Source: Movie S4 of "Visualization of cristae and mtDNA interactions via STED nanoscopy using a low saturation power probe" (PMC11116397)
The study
The authors made a photostable dye for the mitochondrial inner membrane, HBmito Crimson, and use it for time-lapse super-resolution (STED) imaging of living cultured cells, together with a DNA dye, to follow cristae (folds of the inner membrane) and mitochondrial DNA (mtDNA).

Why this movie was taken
It is one of several recordings of how mitochondria change shape and how cristae and mtDNA are arranged meanwhile. No drug treatment is stated for it. The cell line is not stated for this movie; most imaging in the paper uses COS7 cells. Single merged panel: magenta is HBmito Crimson (inner membrane, STED); green is SYBR Gold (mtDNA, ordinary confocal, so at lower resolution than magenta). The printed clock runs from 00:00 to 03:31, apparently min:s, with about 50 distinct frames, so roughly 4 s apart. Scale bar 1 µm.

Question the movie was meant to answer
How do the shape of the mitochondria, the arrangement of their cristae and the position of mtDNA change over time, if at all, and where?

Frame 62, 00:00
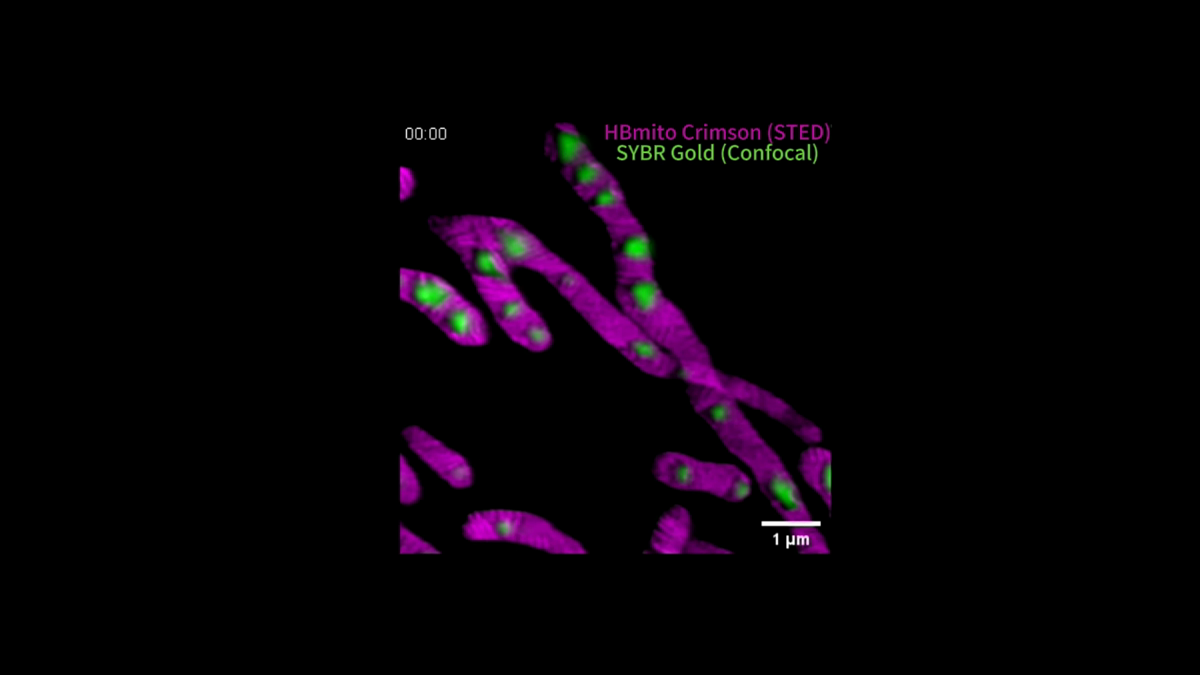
These are mitochondria in a living cultured cell, each a tube whose inner membrane folds into cristae, the sheets that carry the respiratory chain and ATP synthase. In other work, MICOS holds the crista necks and ATP synthase dimers shape their edges. mtDNA lies in the matrix, packed with TFAM into nucleoids roughly 100 nm across; confocal blur makes them look larger here. Motors, fission and fusion can reshape the tubes within seconds to minutes, and the movie asks whether cristae and nucleoids rearrange with them.

At the start the population is mixed: short rods lie beside tubules several micrometres long. HBmito Crimson resolves fine stripes running mostly across the tubes, so the cristae are stacked in the ordinary lamellar way, with no obvious swelling or loss of folds. SYBR Gold marks separate nucleoids, several strung along the longest tubule and others near rod tips. Many occupy places where the inner-membrane signal is weak, which suggests that they sit in matrix pockets between cristae.

Two limbs meet in a hooked mitochondrion, and a thin tubule crosses or joins the long one. A single image cannot tell continuous membrane from overlap; later movement may.

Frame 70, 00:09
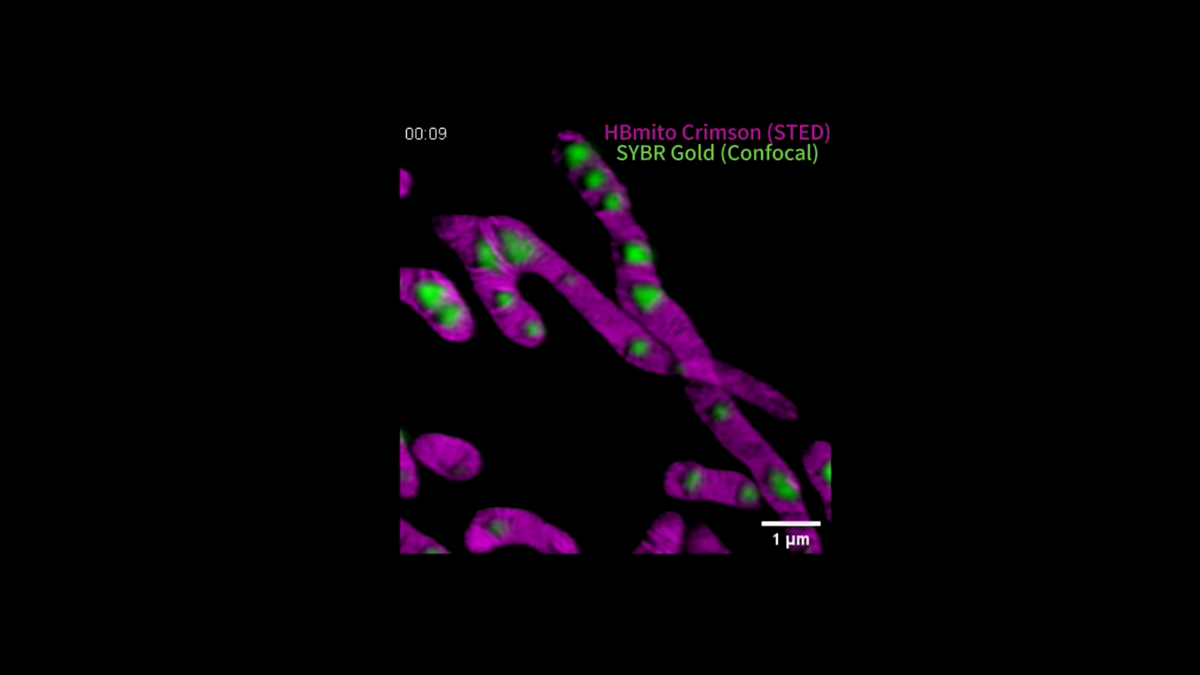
The mitochondria are changing length within seconds, while their nucleoids stay in order and mostly travel with the tube. The thin tubule pulls its free tip back by about half a micrometre, a speed motors or recoil of a stretched membrane could produce; the long tubule beside it barely moves, which still fits either a side branch or an overlap. The short rod below the hooked mitochondrion becomes shorter and broader, probably from relaxed tension or tilting out of the focal plane.

In the rod with two bright nucleoids, the end draws back and the nucleoids come closer, from roughly 0.7 to 0.5 µm, so the matrix between them shortens or tilts too. Cross-tube cristae persist throughout. In the hook, a bright inner-membrane line now separates the nucleoids of the two limbs, suggesting apposed membranes or an obliquely running crista rather than freely shared matrix there. No fission or fusion is clear yet.

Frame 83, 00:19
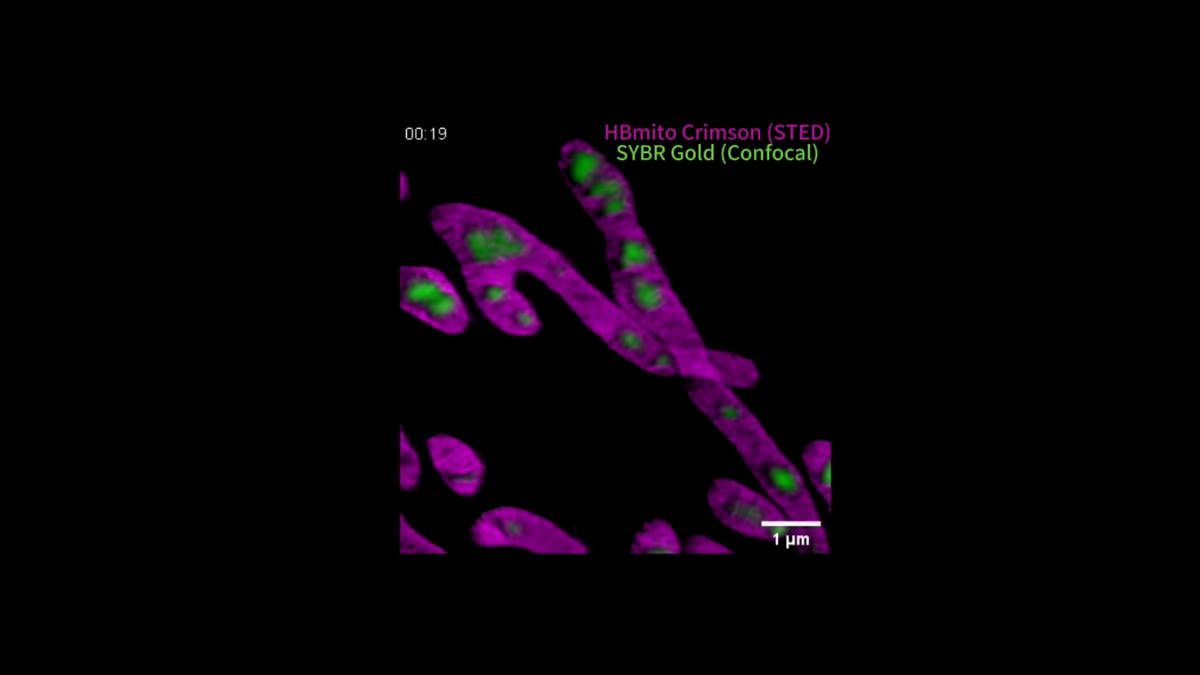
The thin tubule keeps shortening: its tip retreats about 0.9 µm in 10 s and becomes blunt and wider, as expected if membrane and matrix are gathered up when tension falls or a motor lets go. The two nucleoids in the hooked mitochondrion's long limb shift the same way, about 0.3 µm near the crossing and less farther back, while those in the long tubule barely follow. With the brighter membrane signal where the tubes cross, this favours the thin tubule being that limb's end, passing over or under the long tubule, rather than a side branch.

In the bend of the hook, the bright membrane line is gone and two nucleoids now form one broad patch. An inner-membrane partition may have opened or tilted; a focus shift could look similar, so fusion is unproven. A second two-nucleoid rod, not the one beside the hook, moves about 0.8 µm and swings alongside the long tubule's far half, probably pulled along the cytoskeleton. Fine stripes cross its broadened nucleoid signal, suggesting that cristae interleave with mtDNA there, although out-of-plane overlap is possible.

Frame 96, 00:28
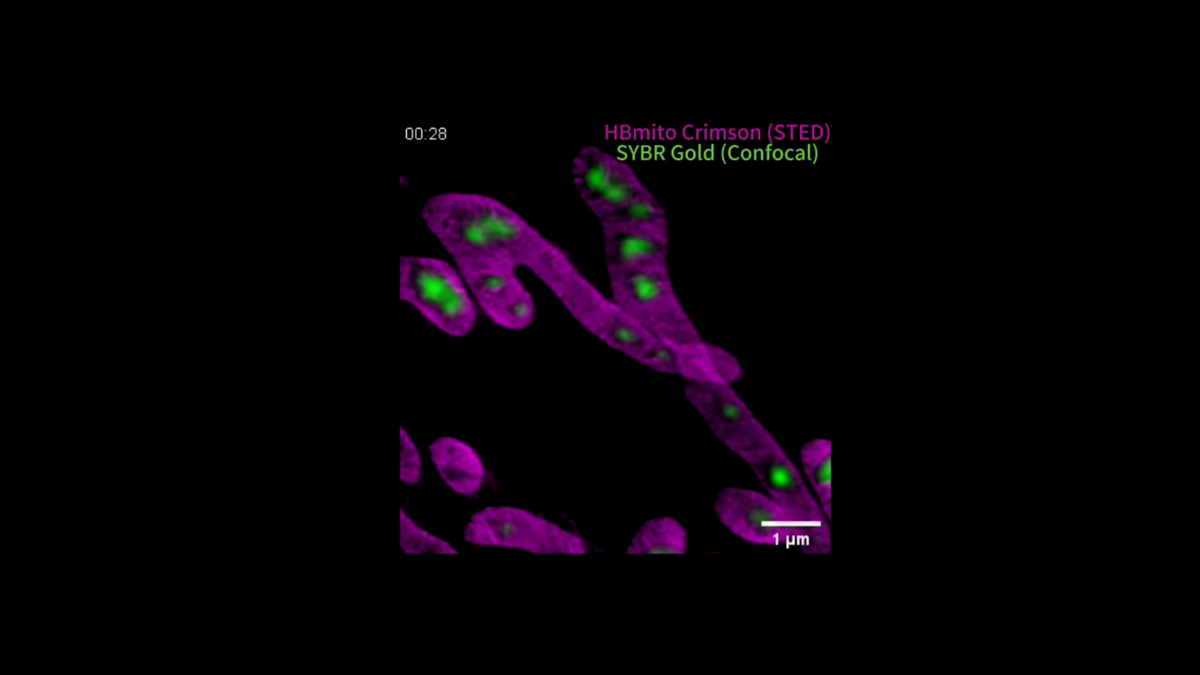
The retraction is slowing while the long tubule's free end begins to buckle. The thin tip withdraws only about 0.3 µm in 9 s, a third of its earlier pace, and part of that is the whole hooked mitochondrion drifting the same way, nucleoids included. The end is now a blunt lobe overlapping the long tubule.

The long tubule's free end kinks sideways. Its tip nucleoid comes about 0.4 µm closer to the next-but-two, and one nucleoid sits on the outer side of the bend, while those beyond the crossing stay put. Local pushing or pulling by the cytoskeleton is likely, with the crossing perhaps acting as an anchor. The nucleoids keep their order.

In the hook's bend, the broad mtDNA patch resolves into two joined lobes. Nucleoids look sharper elsewhere too, so the earlier broadening was probably partly focus. But the bright membrane line between them does not come back with the sharper focus: the signal there is now only about half that at 00:00. The partition has therefore probably opened or tilted rather than merely blurred. The neighbouring rod now nearly touches the hook's short limb, but a dark gap remains: apposition, not fusion.

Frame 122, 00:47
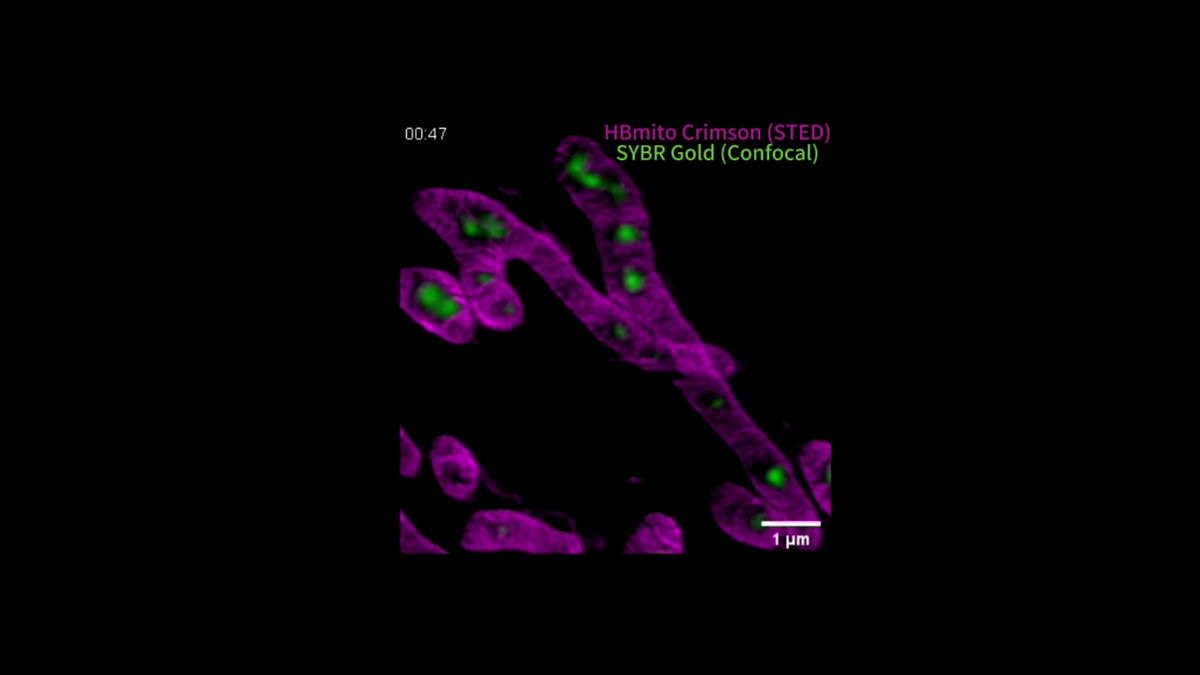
The hook's short limb and the neighbouring rod have closed their gap and now touch. By 00:38 their edges meet, and by 00:47 a bright inner-membrane seam marks the contact. Each keeps its own outline and nucleoids, so this is docking without evidence of matrix mixing. Mitofusins can tether outer membranes in such contacts, but simple pressing would look the same.

The short limb also narrows at its neck, from about 0.9 to 0.7 µm, with cristae striping the narrowed part. Bending against the rod could do this; an early fission constriction is possible, but both sides remain joined.

The thin tip has essentially stopped retracting, now only drifting with its neighbours. The long tubule's buckled end straightens and its nucleoids spread slightly, consistent with compression relaxing. In the hook's bend, the two mtDNA lobes blur together and separate again, which focus or small nucleoid movements could explain. The space between them keeps losing inner membrane, down to about a fifth of the average signal by 00:47, so the two nucleoids now seem to share one cristae-poor pocket.

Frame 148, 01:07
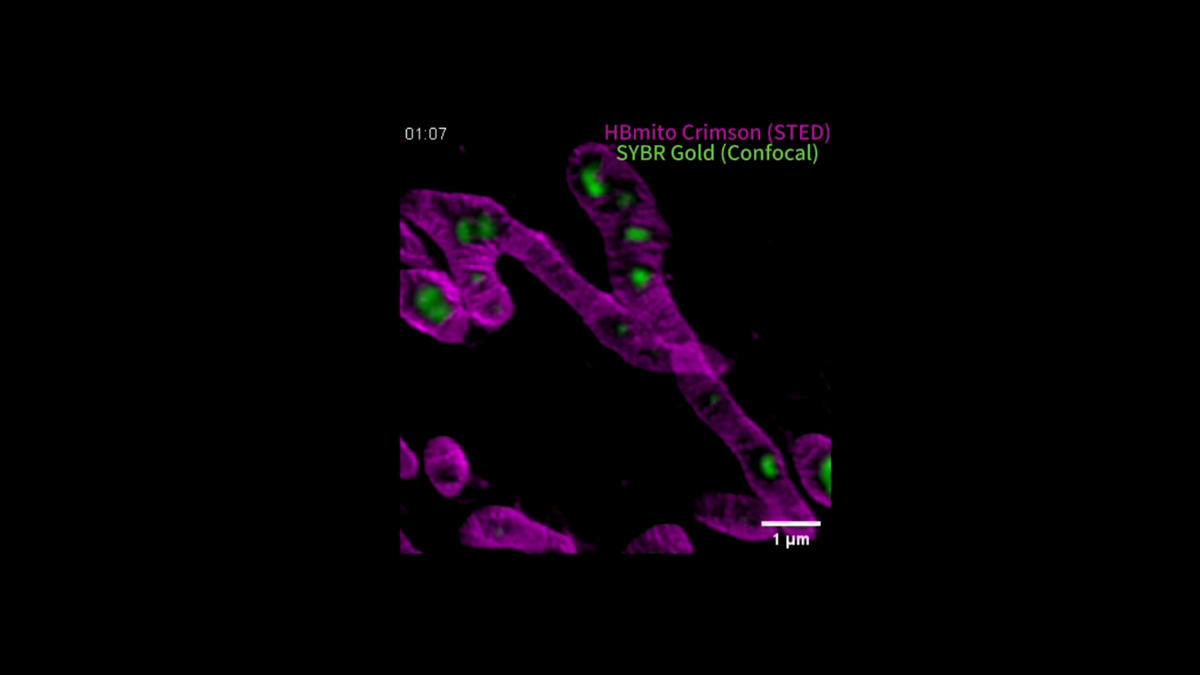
The long tubule's flank begins to bulge beside its fourth nucleoid. That edge moves out by about 0.25 µm between 00:57 and 01:07 while the opposite edge stays put, and the nucleoid spreads across the tube, from about 0.14 to 0.21 µm wide. Sideways pulling on the tube would do both. The free end broadens by roughly 0.1 to 0.2 µm, and its tip mtDNA gathers into a bright crescent with a fainter neighbour. Beyond the crossing, the two nucleoids move about 0.1 µm closer, suggesting mild shortening; the order of all of them is unchanged.

The hooked mitochondrion now reads better as a three-armed one: its bend carries a short third arm, which pushes outward by at least 0.25 µm. The bend's two mtDNA lobes tilt at 00:57, then lie side by side again, without leaving the junction.

The short limb's neck does not narrow further, staying near 0.7 to 0.8 µm, and the closely stacked cristae that span it look more wrinkled by 01:07. This weakens the fission idea and fits a bending limb. The docked rod stays in contact but unfused; an oblique inner-membrane line beside its nucleoids, probably a crista, marks off a DNA-poor end.

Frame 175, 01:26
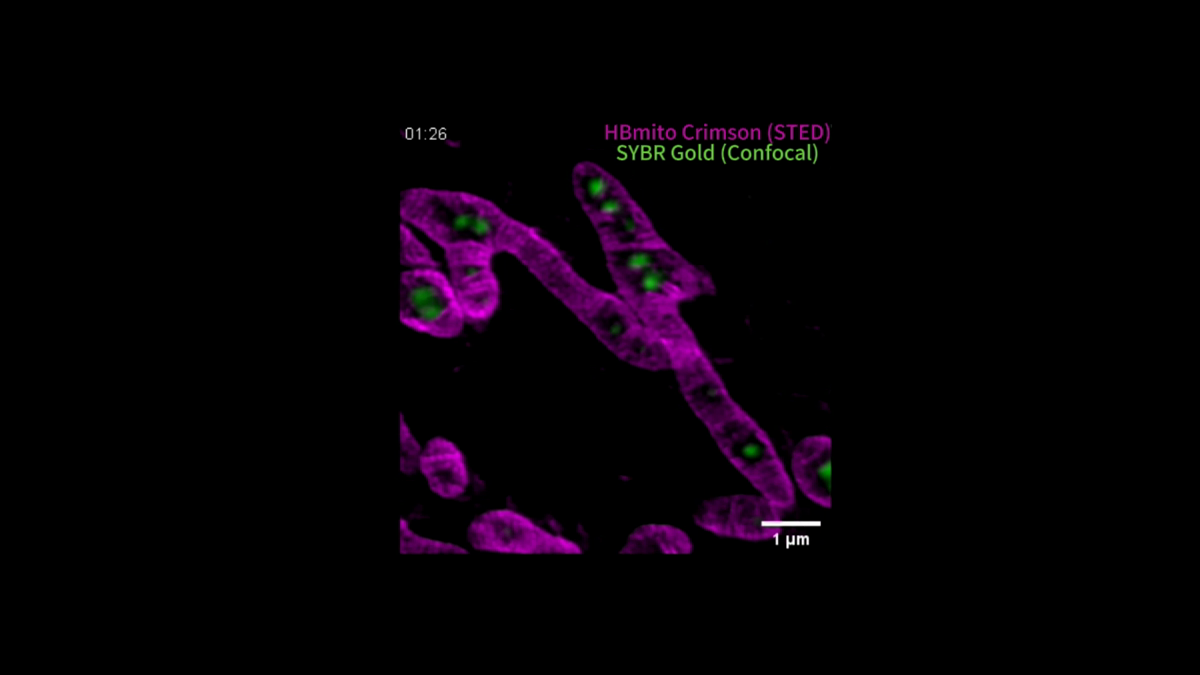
A new branch starts on the long tubule's flank, and the cristae beneath it rearrange at the same moment. By 01:16 the bulge has become a spike of roughly 0.7 µm, which barely lengthens afterwards. In the same 10 s the stack of cristae between the two nucleoids at its base thins out: the membrane signal there falls from about 0.8 of the average at 01:07 to 0.4, then 0.3 by 01:26. The nucleoids' two cristae-poor pockets join into one, growing from about 0.25 to 0.4 µm². The frames are too far apart to say whether clearing or pulling came first. The nucleoids close from about 0.75 to 0.4 µm, but no mtDNA visibly enters the spike. In other cells, kinesin KIF5B pulls out such tubules, often near nucleoids (PMC7478960); a local attachment would also fit.

The free end withdraws about 0.3 µm and narrows, and the opposite end retreats about 0.6 µm, its nucleoid 0.4 µm, so membrane and matrix are probably redistributed. The tip crescent separates into the two tip nucleoids already distinct at 00:00, so this is not replication.

The thin tip resumes retracting and slips back under or over the long tubule. Movement beyond the crossing also weakens the anchor idea.

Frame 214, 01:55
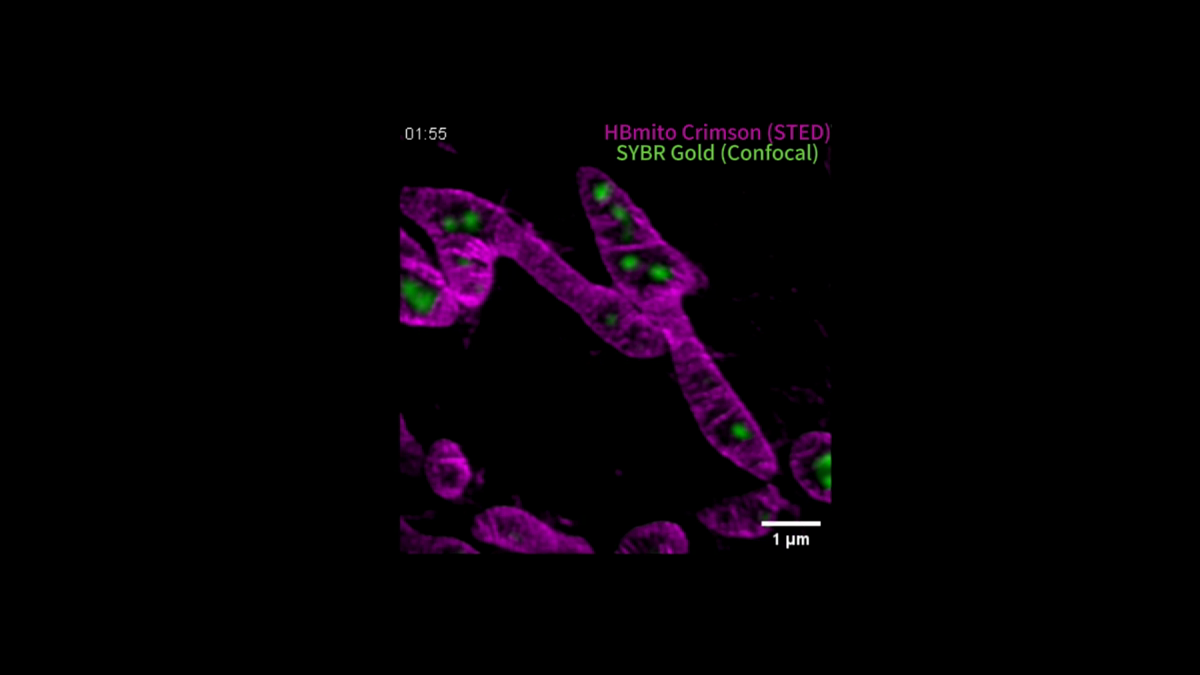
The long tubule is still shortening at its far end, but the pull on its branch seems to be easing. The far end draws back about 0.5 µm, and its nucleoid follows by about 0.35 µm. A gap of about 0.2 µm opens to the neighbouring rod by 01:45, but by 01:55 a projection of the rod reaches back to the retreating tip. The limb widens while tapering toward the crossing, and its cross-tube cristae become easier to see, so membrane and matrix are probably being gathered into it; sharper focus may also help.

The spike settles into a broad, triangular shoulder. By 01:45 the two nucleoids at its base have swung from lying along the tube to lying across it, one moving about 0.2 µm toward the branch. Their shared cristae-poor pocket persists at about 0.4 µm², bounded toward the free end by one sharp cross-membrane, so the cristae have not closed in again and mtDNA has room to turn.

The hook's short limb shortens and its neck rewidens from about 0.7 to 0.9 µm, which argues against progressive fission by constriction. Its cristae now arch, and a curved inner-membrane boundary separates its nucleoid from those in the bend; a crista, a partition or overlap could explain it. The docked rod remains distinct.

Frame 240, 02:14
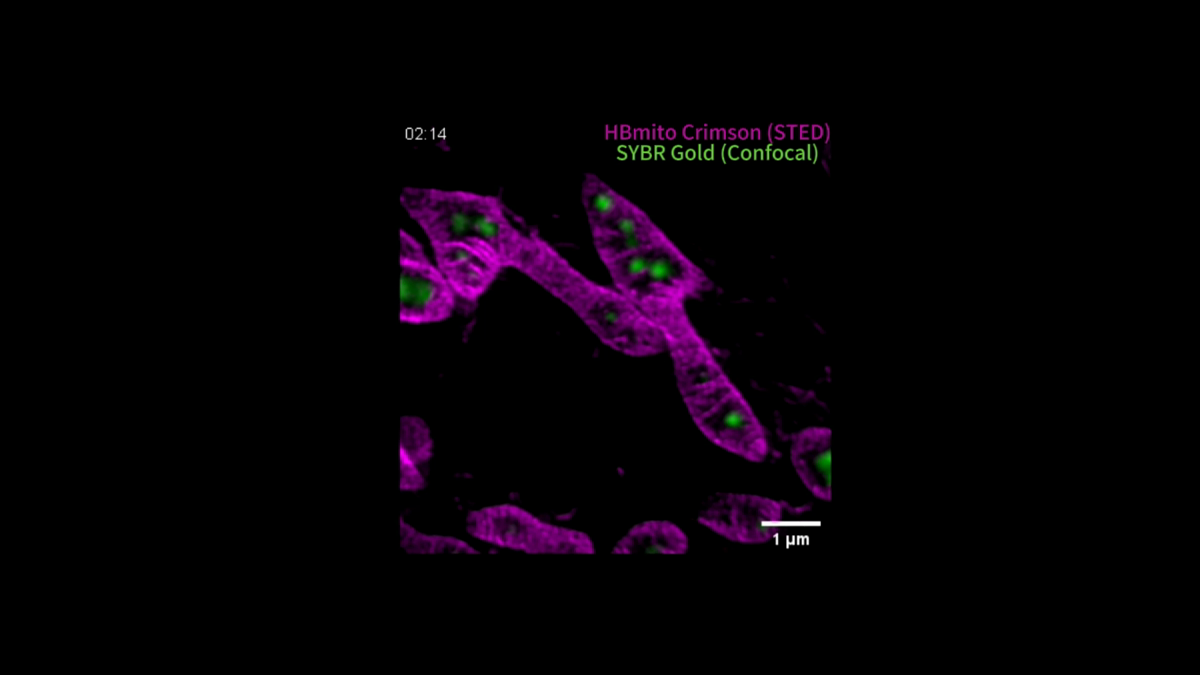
The long tubule keeps drawing in from both ends, but its far end still does most of the work. That end retreats about 0.4 µm and its nucleoid follows by 0.2 µm, while the free end withdraws only about 0.1 µm. The two nucleoids at the branch base close from roughly 0.55 to 0.35 µm, yet the triangular shoulder barely moves, so the branch is probably held while membrane and matrix crowd behind it.

The hook's short limb now tapers, and several arched cristae stack clearly across its neck; bending and compression fit, though sharper focus helps. The bend's two nucleoids shift about 0.2 µm toward the long limb, still side by side. The docked rod remains separate.

A small mitochondrion nearby rounds up and travels about 0.7 µm in 19 s, ending against or over its neighbour, with a brighter membrane zone where the two meet. This is contact or overlap, not proven fusion. It shows no mtDNA now, although a faint nucleoid sat near one end until 00:19. That nucleoid has probably turned or moved out of focus rather than been lost.

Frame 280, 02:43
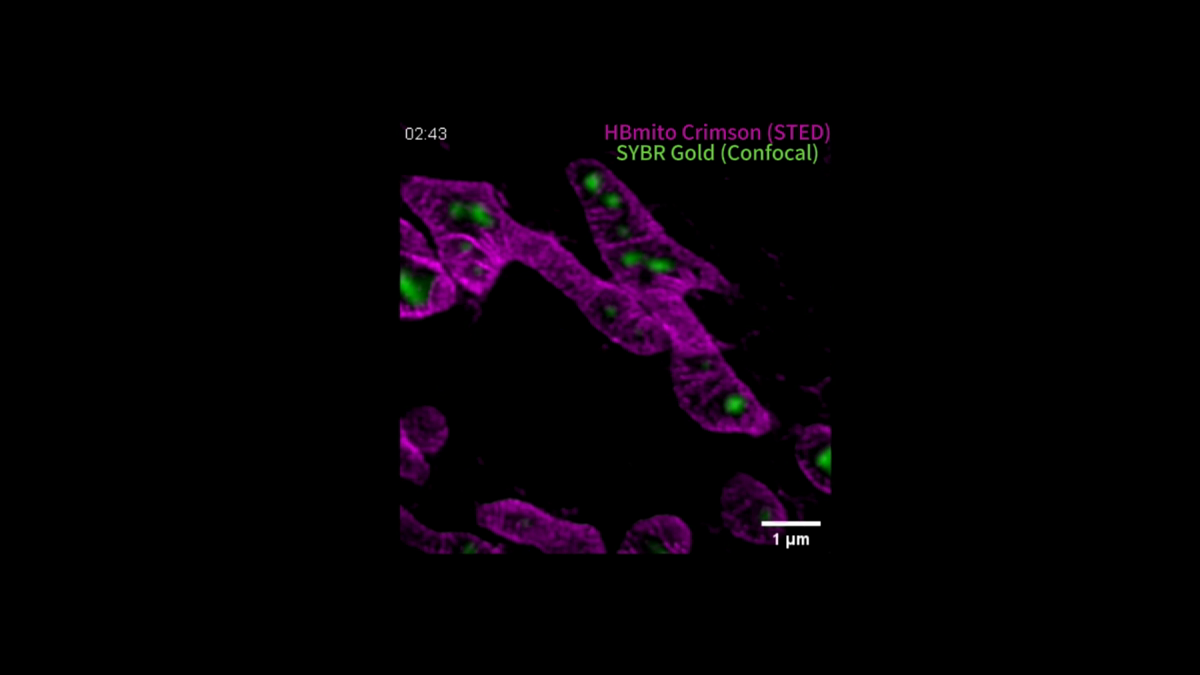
The long tubule now re-extends at its free end and branch, reversing the earlier drawing-in. The free tip advances about 0.3 µm, partly with general drift. The branch's tip moves about 0.3 µm away from the nucleoids at its base and sharpens, mostly late, so its pull was not simply fading. Inside the tubule, the second and third nucleoids separate from about 0.3 to 0.55 µm with cristae between them, and the pair at the branch base spreads from roughly 0.35 to 0.5 µm. Stretching the matrix would do this without replication or reordering.

The far end first retreats about 0.5 µm and rounds by 02:23, then re-extends and is drawn sideways into a point by 02:43. Its nucleoid follows only partly. Renewed cytoskeletal pulling on a slackened end is likely.

In the hook's short limb, an inner-membrane line now lies between two mtDNA spots. The small mitochondrion and its neighbour show separate outlines, supporting contact rather than fusion.

